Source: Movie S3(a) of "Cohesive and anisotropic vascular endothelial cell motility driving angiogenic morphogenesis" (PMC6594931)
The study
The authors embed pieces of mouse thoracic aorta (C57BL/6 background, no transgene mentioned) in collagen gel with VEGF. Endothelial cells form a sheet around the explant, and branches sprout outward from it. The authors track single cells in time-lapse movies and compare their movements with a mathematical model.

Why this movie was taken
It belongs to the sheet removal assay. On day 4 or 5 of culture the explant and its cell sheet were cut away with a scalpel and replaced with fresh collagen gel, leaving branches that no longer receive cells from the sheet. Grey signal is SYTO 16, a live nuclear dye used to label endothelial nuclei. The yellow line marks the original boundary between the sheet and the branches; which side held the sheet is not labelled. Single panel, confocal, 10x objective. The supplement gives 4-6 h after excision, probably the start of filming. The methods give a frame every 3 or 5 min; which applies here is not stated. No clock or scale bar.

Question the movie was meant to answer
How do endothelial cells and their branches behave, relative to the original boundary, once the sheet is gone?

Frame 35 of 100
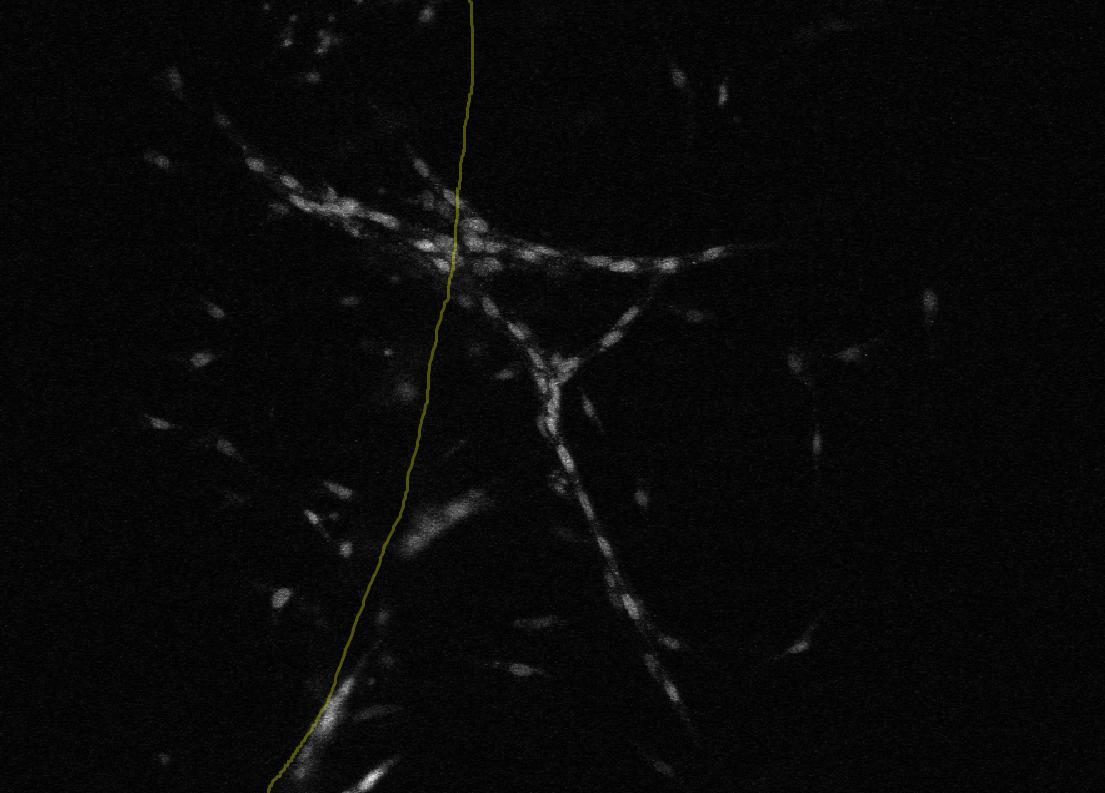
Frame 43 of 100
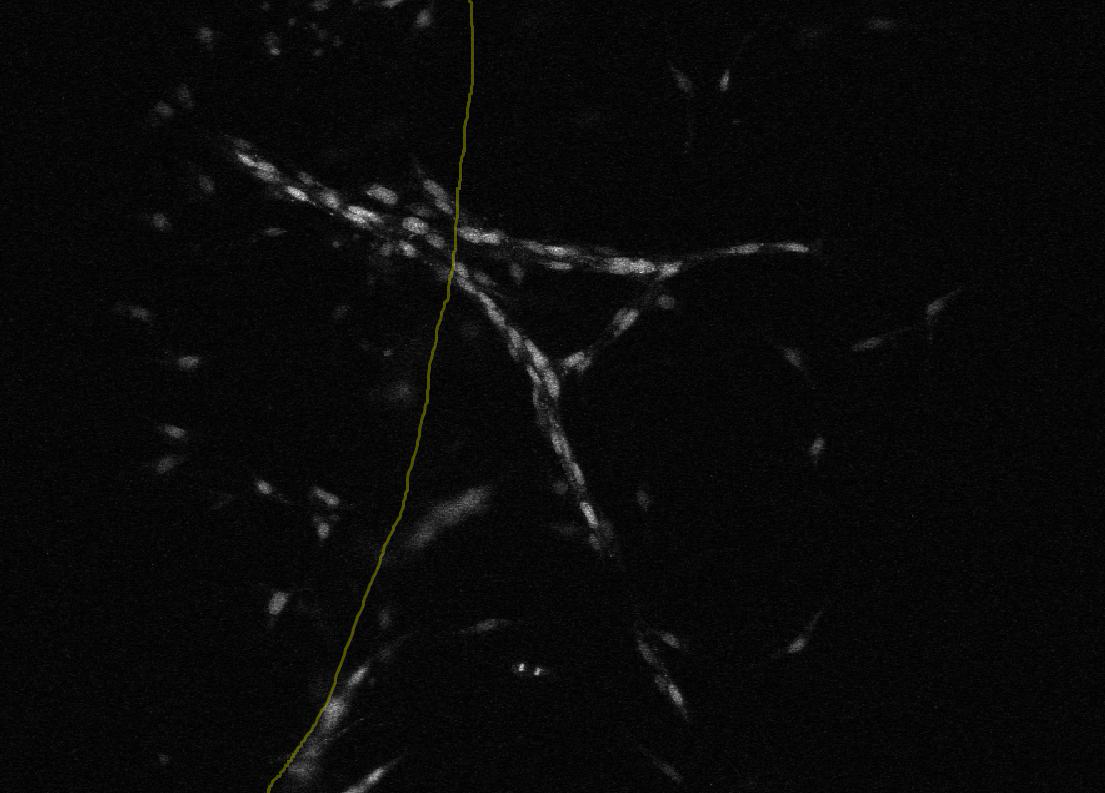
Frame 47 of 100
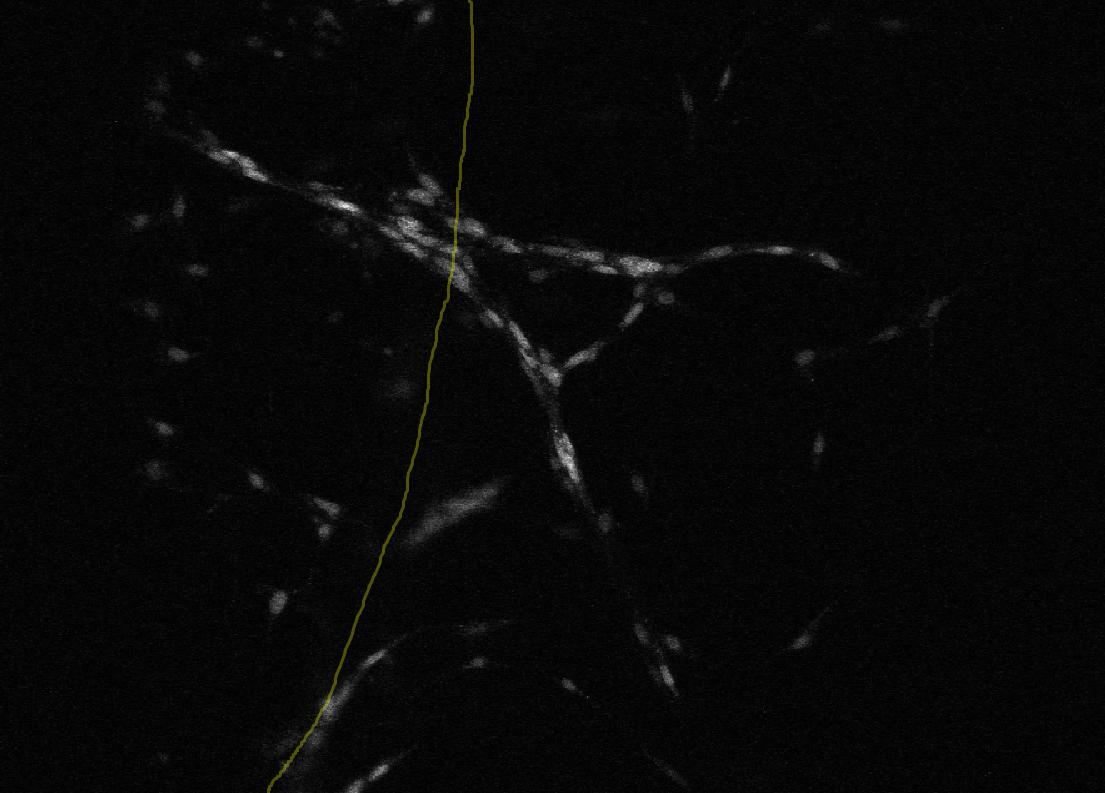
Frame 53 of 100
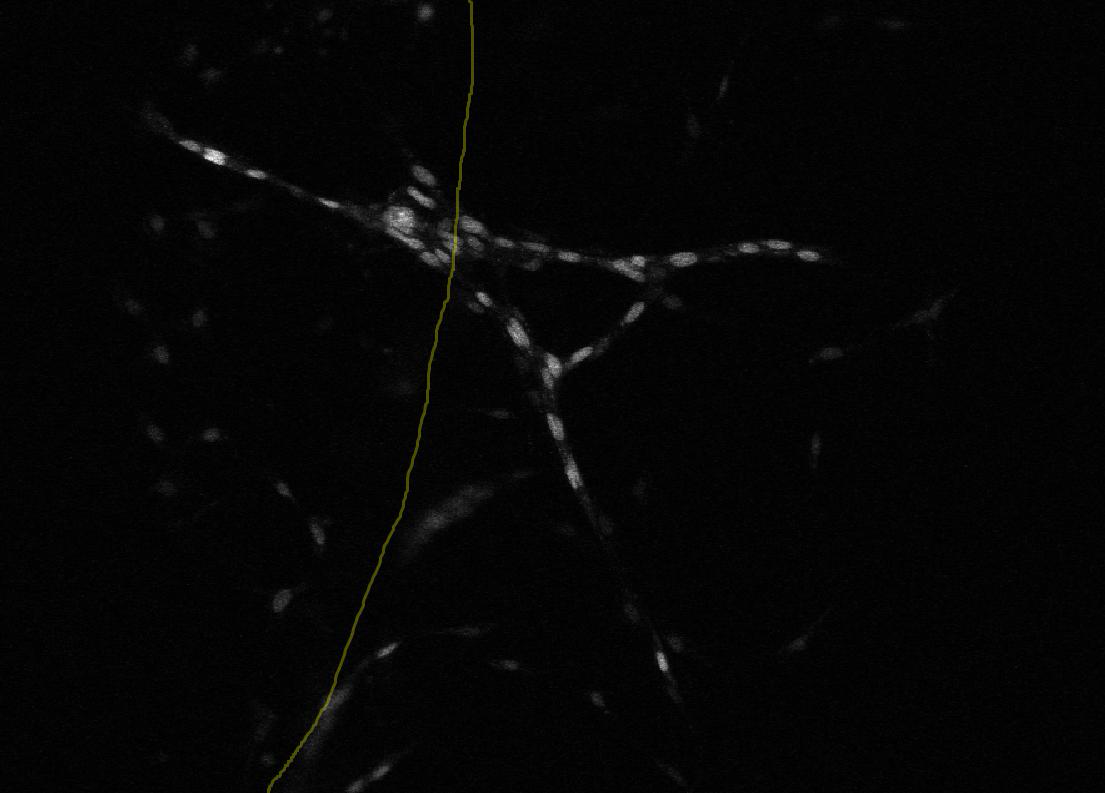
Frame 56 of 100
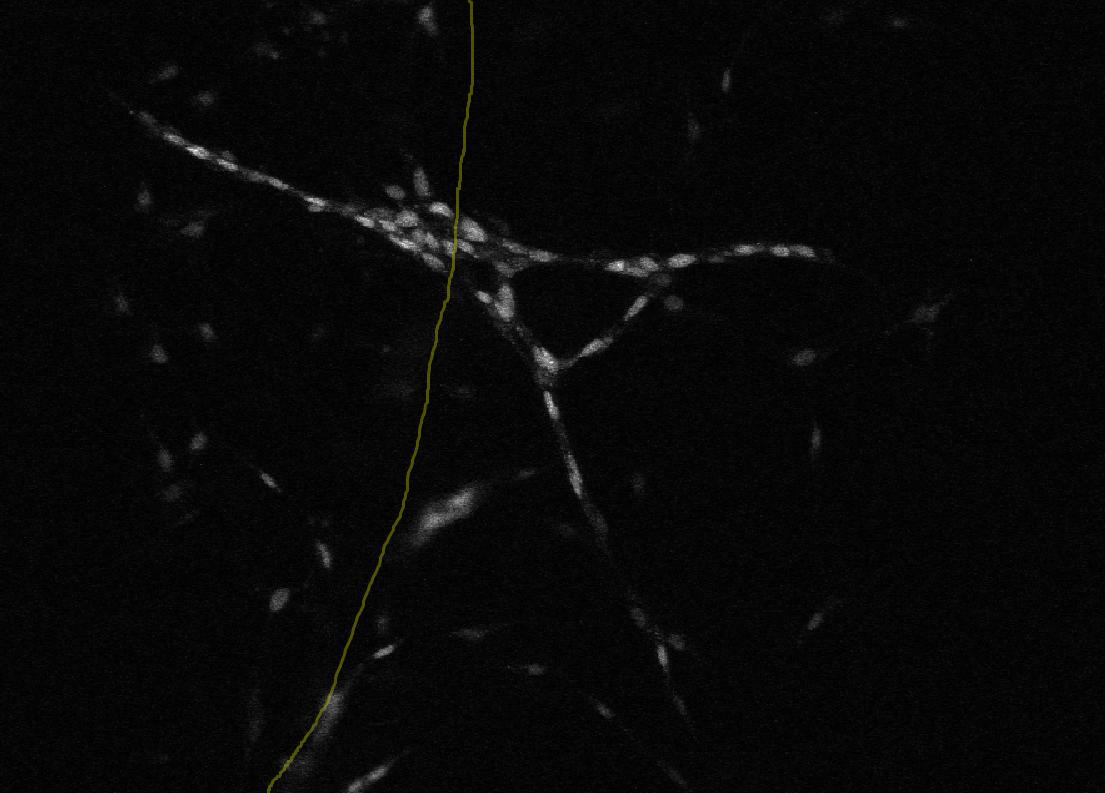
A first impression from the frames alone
Separate lone cells sit just beyond growing tips, and the outward branch bends toward them. Seen: lone nuclei lie ahead of the rearward sprout's file around frames 34-57. A small group of lone cells waits beyond the outward branch from about frame 43. Between about frames 74 and 83 that branch, which had run nearly straight, curves toward the group and its process reaches it. A lone cell also associates with the long arm's tip (about frames 26-35 and 63-100). The notes treat these as separate incidental contacts; together they suggest a pattern across tips. Inference: lone cells (pericytes, fibroblasts, macrophages or detached endothelial cells) may guide the tips by preparing a matrix path, pulling on collagen or secreting cues. Alternatively, both may follow the same collagen fibres, or tips may attract the cells. Chance is possible because lone cells are common in the gel.

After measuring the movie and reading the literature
One vessel tip turns toward a stationary cell
One growing vessel branch turned about 30 degrees roughly toward a stationary lone cell and later touched it, but only 6 of 19 scored tip tracks turned toward their nearest lone cell, so no guidance pattern was found, although this test would miss guidance of a minority of tips.

The deciding tests, cell identity, collagen structure, depth and removal of a lone cell, cannot be run on these movies. The test that could be run came out against a general pattern: 6 of 19 growing-tip tracks turned toward their nearest lone cell. It would detect guidance of three quarters of tips about 78% of the time, but of half only 41%, so occasional guidance is not excluded.

What is seen is one clear event. After the sheet is cut away, the outward branch grows nearly level until frame 43. Its tip then shows two prongs. The down prong persists, and within about three frames the tip points 22-31 degrees downward. A solitary cell lies at 23-25 degrees, 95-110 px off by then. It was in place by frame 26 and barely moves, so the tip approaches the cell. The bend comes some thirty frames earlier than first reported. Alignment is brief: 12 of 31 later frames fall within 8 degrees, and in 27 of 31 the tip points short of the cell. The tip slips back, and its process reaches the cell at about frames 69-72. The leading nucleus halts just short of it.

The other two named tips do not home. The rearward sprout meets lone cells at frames 32-40, but they move off and it takes a flatter course. The long arm has a cell beside it and keeps its line. In the other removal movies, 5 of 11 tracks in S3b and 0 of 1 in S3c turned toward lone cells. Tracks with almost no lone cell ahead bent as much as the others, median 23 against 17 degrees, and one S3c branch curves in gel without visible nuclei. Pulling the other way, one S3b sprout reaches a lone cell at frame 40 and curves toward another at frame 100, and in S3c a lone nucleus precedes a rear sprout.

The automatic tracks are segments, not independent tips, and skip frames 36-45 of the key branch. Some stromal cells appear unlabelled.

I favour bending with chance encounters (about 65%); a shared track or pull from that one cell remains possible, inferred from one event chosen after the fact. The source paper does not discuss it in the parts read; its Supplementary Fig. S3 could not be opened. Tip filopodia reaching toward solitary myeloid cells are already described in retina, leaving one live-tracked turn as new.

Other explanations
All are inference. (A) Shared collagen track or tension line between tip and T (about 17%, this branch only). For: another lone cell moves along a line to T and, after a division at frame 74, a daughter travels to T. Against: those cells came along a different line; no collagen image. (B) T attracts or pulls the tip by a secreted cue or matrix traction (about 14%). For: T is stationary and precedes the turn; the down prong persists. Against: 6 of 19 tracks toward; heading short of T in 27 of 31 frames after the turn; both automatic tracks of this branch score slightly away from their nearest lone cell (-2.6 and -1.6 deg, a check, key turn missed); slip-back at 48-56. (C) Tips attract lone cells (about 4%). For: known for microglia. Against: T does not approach. (D) Different depth, so contact is only apparent: not excluded, no z information; compatible with chance, so not added to the total.

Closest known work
Nearest: PMC3018482 (opened, passages). Microglia lie ahead of the retinal plexus; tip filopodia extend toward and touch them; in aortic rings microglia promote sprouting by a soluble product and migrate toward the vessels, while MEFs turn away. Same: tips reaching toward solitary cells; aortic explant in collagen. Differs: tip contacts are in fixed retina, cells identified. Left as new: only one live-tracked turn, in unidentified cells, after sheet removal. PMC6770602 (opened, passages): live aortic rings; pericytes migrate along sprouts independently of ECs and divide into oppositely migrating daughters. No steering toward cells ahead in the passages read. From search abstracts only, not opened: PMC12702683, zebrafish tips go from a non-directional to a directional phase toward a target vessel; PMC6478854, contracting fibroblasts attract macrophages through collagen; PMC4763258, sprout heading switches between two lamellipodia.

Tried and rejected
Test on all skeleton endpoints (82-123 tracks used, p 0.40-0.77): no effect, but includes side stubs, so restricted to 31 growing tracks. Negative scores not read as avoidance: not predicted, and pieces of the branch may count as lone cells. My first claim that the heading locked onto T for many frames was dropped after counting 12 of 31 frames. Bend at frames 74-83: rejected. Drift: rejected for the turn. No absolute speeds: no scale or clock. Two lone cells near the branch divide at frame 74; not pursued.

